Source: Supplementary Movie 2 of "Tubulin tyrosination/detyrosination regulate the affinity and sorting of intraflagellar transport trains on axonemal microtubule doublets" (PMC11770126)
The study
The authors work with the green alga Chlamydomonas reinhardtii and ask whether tubulin tyrosination and detyrosination play a role in the movement of IFT trains. They developed a method that uses detergent to extract trains from cilia, so that these can be studied on microtubules polymerized in vitro.

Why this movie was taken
It documents the detergent step. Cells lie on a coverslip in a droplet of buffer; a micropipette (opening about 2 µm) held 10–20 µm above the glass ejects a tiny dose of 1% Igepal CA-630, meant to dissolve the ciliary membrane. A white circle marks the detergent shot. Single greyscale fluorescence panel, TIRF microscopy. The fluorescent label and strain are not stated for this movie. 81 frames, 40 ms apart; the printed clock runs from -0.920 s to +2.280 s, with zero presumably the shot (not stated). Scale bar 2 µm.

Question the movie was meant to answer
What, if anything, happens to the fluorescence of the cilia and its surroundings around the detergent shot, when, and where?

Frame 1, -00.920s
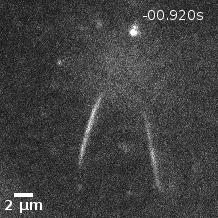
A Chlamydomonas cell rests with its two cilia spread along the glass, their membranes presumably still intact because the detergent has not yet been fired. Each cilium is known to contain a microtubule axoneme of nine doublets around a central pair, wrapped in a membrane continuous with that of the cell. Between doublets and membrane run IFT trains, polymers of IFT-A and IFT-B complexes: kinesin-2 carries them to the tip along B-tubules, and dynein-2 returns them along A-tubules. B-tubules are enriched in detyrosinated tubulin and A-tubules in tyrosinated tubulin, which is why the authors ask whether this modification guides the trains.

Here both cilia hold fluorescent material along about 8 µm of visible length, while the cell body is probably the diffuse haze between and beyond their bases, largely out of reach of the shallow TIRF field. The fainter cilium may simply lie farther from the glass. The label could be on trains, membrane or soluble matrix; a single frame cannot show whether trains are moving. The compact bright spots away from the cilia are unidentified.

The shot will test what the membrane retains: freely diffusing protein should escape quickly, whereas axoneme-bound material could stay behind.

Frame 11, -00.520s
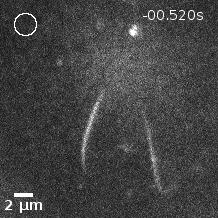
The detergent is being fired, but both cilia still hold their fluorescence along the length, so there is no sign yet that their membranes have opened. The shot circle is absent at -0.600 s and present from -0.560 s, so the clock's zero is not the start of the shot. The circle probably marks only the timing: in the paper's companion movies it also sits in a corner while cilia lose their label elsewhere. Where the pipette opens over this cell is therefore unknown, and Igepal must first cross the gap of 10–20 µm between its mouth and the glass.

Before the circle appeared, the brighter cilium had already bent, its distal third swinging inward by roughly 0.4 µm while its middle and base stayed in place. Detergent therefore did not cause this. Weak dynein-driven bending, a change in adhesion to the glass or fluid flow could. The fainter cilium shows a dim hook at its tip, perhaps a bent distal segment. No individual trains can be resolved.

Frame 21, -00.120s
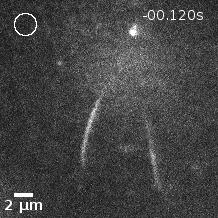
Both cilia still keep their labelled material about 0.4 s after the shot marker appeared, and no fluorescent cloud spreads from either shaft, so there is still no sign that the membranes have opened. If part of the label is soluble, it should escape from a shaft only a few hundred nanometres wide within a fraction of a second of a wide breach. A label bound to axoneme or trains could hide an early breach.

A delay is expected. Detergent must cross the 10–20 µm from the pipette by flow and diffusion, then insert into the bilayer until it breaks into mixed micelles. In the authors' dye-ejection movie, ejected liquid spreads about 10 µm sideways within roughly 0.4 s, and its concentration falls steeply with distance, so detergent may only now be reaching these cilia.

The fainter cilium keeps its dim tip hook, at the limit of detection, and the brighter cilium hardly moves. The cell-body haze has brightened gradually since before the shot, probably because the body is slowly settling, so this is no clear detergent response.

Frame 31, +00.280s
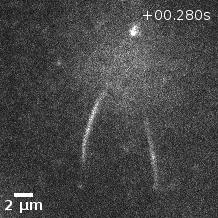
Both cilia still keep their labelled material about 0.8 s after the shot marker appeared, with no abrupt dimming and no cloud escaping from either shaft. Their slow fading, by 10–20% since the start, is shared by a fixed spot on the glass and fits bleaching. The membranes therefore show no sign of a wide breach, although small pores or a bound label could conceal early damage. The circle is last present at -0.080 s, so it probably marks the ejection itself, lasting roughly 0.5 s, and clock zero lies just after its end.

Ejected dye in the authors' own test spreads over 10 µm within about 0.4 s, so some detergent has probably arrived by now. The remaining wait may be the time Igepal needs to build up in the bilayer, especially if the cilia lie toward the dilute edge of the shot.

The fainter cilium's last micrometre swings inward by about 0.3 µm while the shaft behind it stays fixed. This is no larger than the pre-shot bend of its partner and need not be a detergent response; residual dynein activity or gentle flow could explain it.

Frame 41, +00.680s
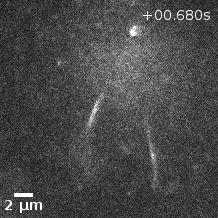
The brighter cilium is losing its crisp signal from the tip toward the base, the first clear change since the shot. Its sharp shaft shortens from nearly 8 to about 4 µm from about +0.44 s onward, while a haze about 2 µm wide grows where the distal half lay.

Two processes fit. Igepal may be dissolving the membrane from the tip, releasing label in a cloud. Alternatively, the cilium may be peeling off the glass, lifting its distal half out of the evanescent field so that it appears dim and blurred. The proximal half stays bright and in place, which argues against a soluble label draining through a wide tip breach. It does not exclude a membrane-bound label: in the authors' companion movie of the membrane glycoprotein FMG1B after a detergent shot, shafts also vanish behind a sharp front while the rest stays bright. The boundary here retreats at roughly 15 µm/s, similar to the roughly 25 µm/s measured there and too fast for IFT, which usually runs at 2–4 µm/s. The front alone cannot choose between dissolution and lifting.

The fainter cilium keeps its label and nearly its position, so any detergent action is not yet evident there.

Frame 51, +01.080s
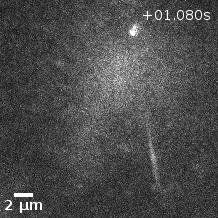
The brighter cilium loses the rest of its crisp signal. Its sharp proximal shaft shortens from about 4 to 2.5 µm by +0.76 s, dims by +0.80 s and is gone by +0.88 s, the boundary reaching the base at 20–25 µm/s.

A hazy band about 3 µm wide still follows the cilium's line at +1.08 s and joins the cell-body haze. It is no dimmer or wider than 0.2 s earlier and holds at least as much signal as the shaft it replaced. In the authors' FMG1B movie, the haze left by a dissolving membrane falls to about a fifth of the shaft's signal within some 0.3 s, so this lasting band favours a cilium lifted above the evanescent field. The cell-body glow also brightens and shifts toward that cilium's base, as if the cell were tilting or moving. Igepal may still have acted, by weakening membrane adhesion or by stripping the membrane from an axoneme that keeps its label.

The fainter cilium keeps its labelled shaft while its tip region swings outward by about 0.4 µm and partly returns; its last micrometre dims, but a wide breach is still not evident there.

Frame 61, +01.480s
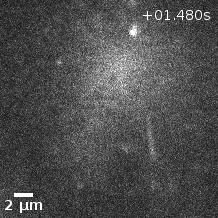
The fainter cilium now loses its distal signal too, repeating the tip-first sequence of its partner about 0.9 s later. It keeps most of its crisp shaft through +1.32 s, while its distal part swings slightly. The boundary then retreats from about +1.36 s, and by +1.48 s only the proximal 4 µm or so remains. It moves at roughly 20–25 µm/s, as in the first cilium and much too fast for IFT.

Lifting out of the evanescent field and a membrane dissolving from the tip both predict such a front. Only very faint haze lies near the former tip so far, and the remaining shaft has not drained, so label free to diffuse along the cilium is unlikely to make up most of the signal.

The brighter cilium's band persists 0.6 s after its shaft vanished, dim and perhaps slightly more diffuse, which still fits a lifted cilium better than a dispersing cloud. The cell-body glow becomes somewhat stronger and rounder, mostly before +1.3 s, probably because the cell is settling or tilting toward the glass; leakage from the body cannot be excluded.

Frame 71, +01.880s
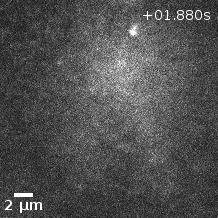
The fainter cilium now loses the rest of its crisp signal, most likely as it finishes leaving the glass. Its sharp shaft shrinks toward the base to about 3 µm by +1.56 s, leaves only a faint trace at +1.60 s and is gone by +1.68 s. A dim band about 3 µm wide then lies along its former line and is as bright at +1.88 s as when it formed, much as happened with its partner.

The brighter cilium's band shows no steady widening a full second after its shaft vanished, although it dims by about a third. A dispersing protein cloud should keep widening as it fades, so this favours a cilium held above the evanescent field, with or without its membrane.

Neither cilium leaves a resolvable axoneme or train on the glass. In the authors' companion movies of demembranated cilia, a thin line of residual spots often stays there, so these axonemes have probably lifted away or keep too little label to detect. Detergent may have dissolved the membrane that anchors the cilia, causing detachment and some leakage together, but the fluorescence alone cannot prove it. The cell-body glow hardly changes.

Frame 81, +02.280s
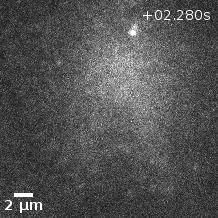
The cell and both cilia now change little, and neither cilium returns to the glass. Two dim bands still diverge from the cell-body glow along the former ciliary lines, about 1.4 s and 0.6 s after the crisp shafts vanished. A free GFP-sized protein would spread roughly 10 µm or more within a second, so much of the label probably stays on structures hanging above the evanescent field. The compact spots on the glass remain sharp, which argues against a general loss of focus.

Ciliary adhesion depends on glycoproteins at the membrane surface, since altered N-glycans weaken it (PMC7759384). The long-favoured adhesion protein FMG1B is not required, because cells lacking both FMG1 isoforms adhere even more strongly (PMC12021028). Igepal may have dissolved the membrane that carries the adhesion and freed axonemes still carrying label. Mechanical detachment with intact membranes remains possible, as does partial release of slowly diffusing large complexes. The movie shows delayed, sequential, tip-first loss after the shot, but no resolvable trains left on the glass.

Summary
Chlamydomonas cilia are axonemes wrapped in membrane, and IFT trains run between the two. The cilia can adhere to glass through glycoproteins of that membrane, which keeps them within the shallow TIRF field. Igepal should dissolve the membrane, freeing soluble protein and perhaps the adhesion, while the axoneme may survive.

Both cilia kept their label through the shot marker (-0.56 to -0.08 s), with only small bends, some of them before the shot. The brighter cilium then lost its crisp signal from tip to base, from about +0.44 s: about 4 µm remained at +0.68 s and none at +0.88 s. The fainter one stayed largely crisp until about +1.32 s, had shortened to some 4 µm by +1.48 s and was gone by +1.68 s. In both, the boundary moved at roughly 15–25 µm/s. Dim bands about 3–4 µm wide remained along both former lines at +2.28 s, and the cell-body glow grew stronger. The authors' legend reads the movie as rapid solubilization of the ciliary membrane. The lasting bands suggest that the cilia also lifted off the glass, with or without their membranes.

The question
The movie answers this partly. When and where are clear: nothing abrupt happens during the shot marker (-0.12 s), then crisp ciliary fluorescence disappears tip-first, beginning about 1.0 s after the marker appears in one cilium (well advanced at +0.68 s) and about 1.9 s after it in the other (+1.48 s). Around each cilium, a diffuse band about 3 µm wide replaces the shaft, and the cell-body glow strengthens (+1.48 and +2.28 s). The cause is not settled. The sharp front resembles the one in the authors' movie of the membrane protein FMG1B, where detergent removes the label at about 25 µm/s. There, however, the haze left behind falls to about a fifth within some 0.3 s, whereas here the bands persist. Without a membrane marker, a stated label or a buffer-only shot, dissolution cannot be separated from detachment. No individual trains are resolved in the cilia before the shot, leaving them or remaining on the glass.

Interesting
1. The two cilia respond about 0.9 s apart, each from the tip. The authors report that cilia nearer the pipette lose their membrane first, so detergent may arrive unevenly; adhesion may also differ, with the free tip yielding first. The sequence is certain; the cause is not. Move the pipette around the cell, add a tracer dye to the detergent, and compare buffer-only shots and mutants with altered N-glycans, whose cilia adhere more weakly (PMC7759384).

2. Dim bands persist along the former ciliary lines for about 0.6 s and 1.4 s without steadily widening. Label may remain on lifted axonemes or large complexes, since free protein should disperse faster. I am moderately confident. Record TIRF and epifluorescence together, with separate axoneme, IFT and membrane markers.

3. The cell-body glow rises slowly from before the shot, then quickly between about +0.9 and +1.3 s, just after the first cilium disappears. The body may tilt or settle toward the glass once ciliary tension is lost, or label may leak from it. My confidence is low. Image the body from the side or in z while tracking a cytoplasmic marker and a membrane-impermeant dye.

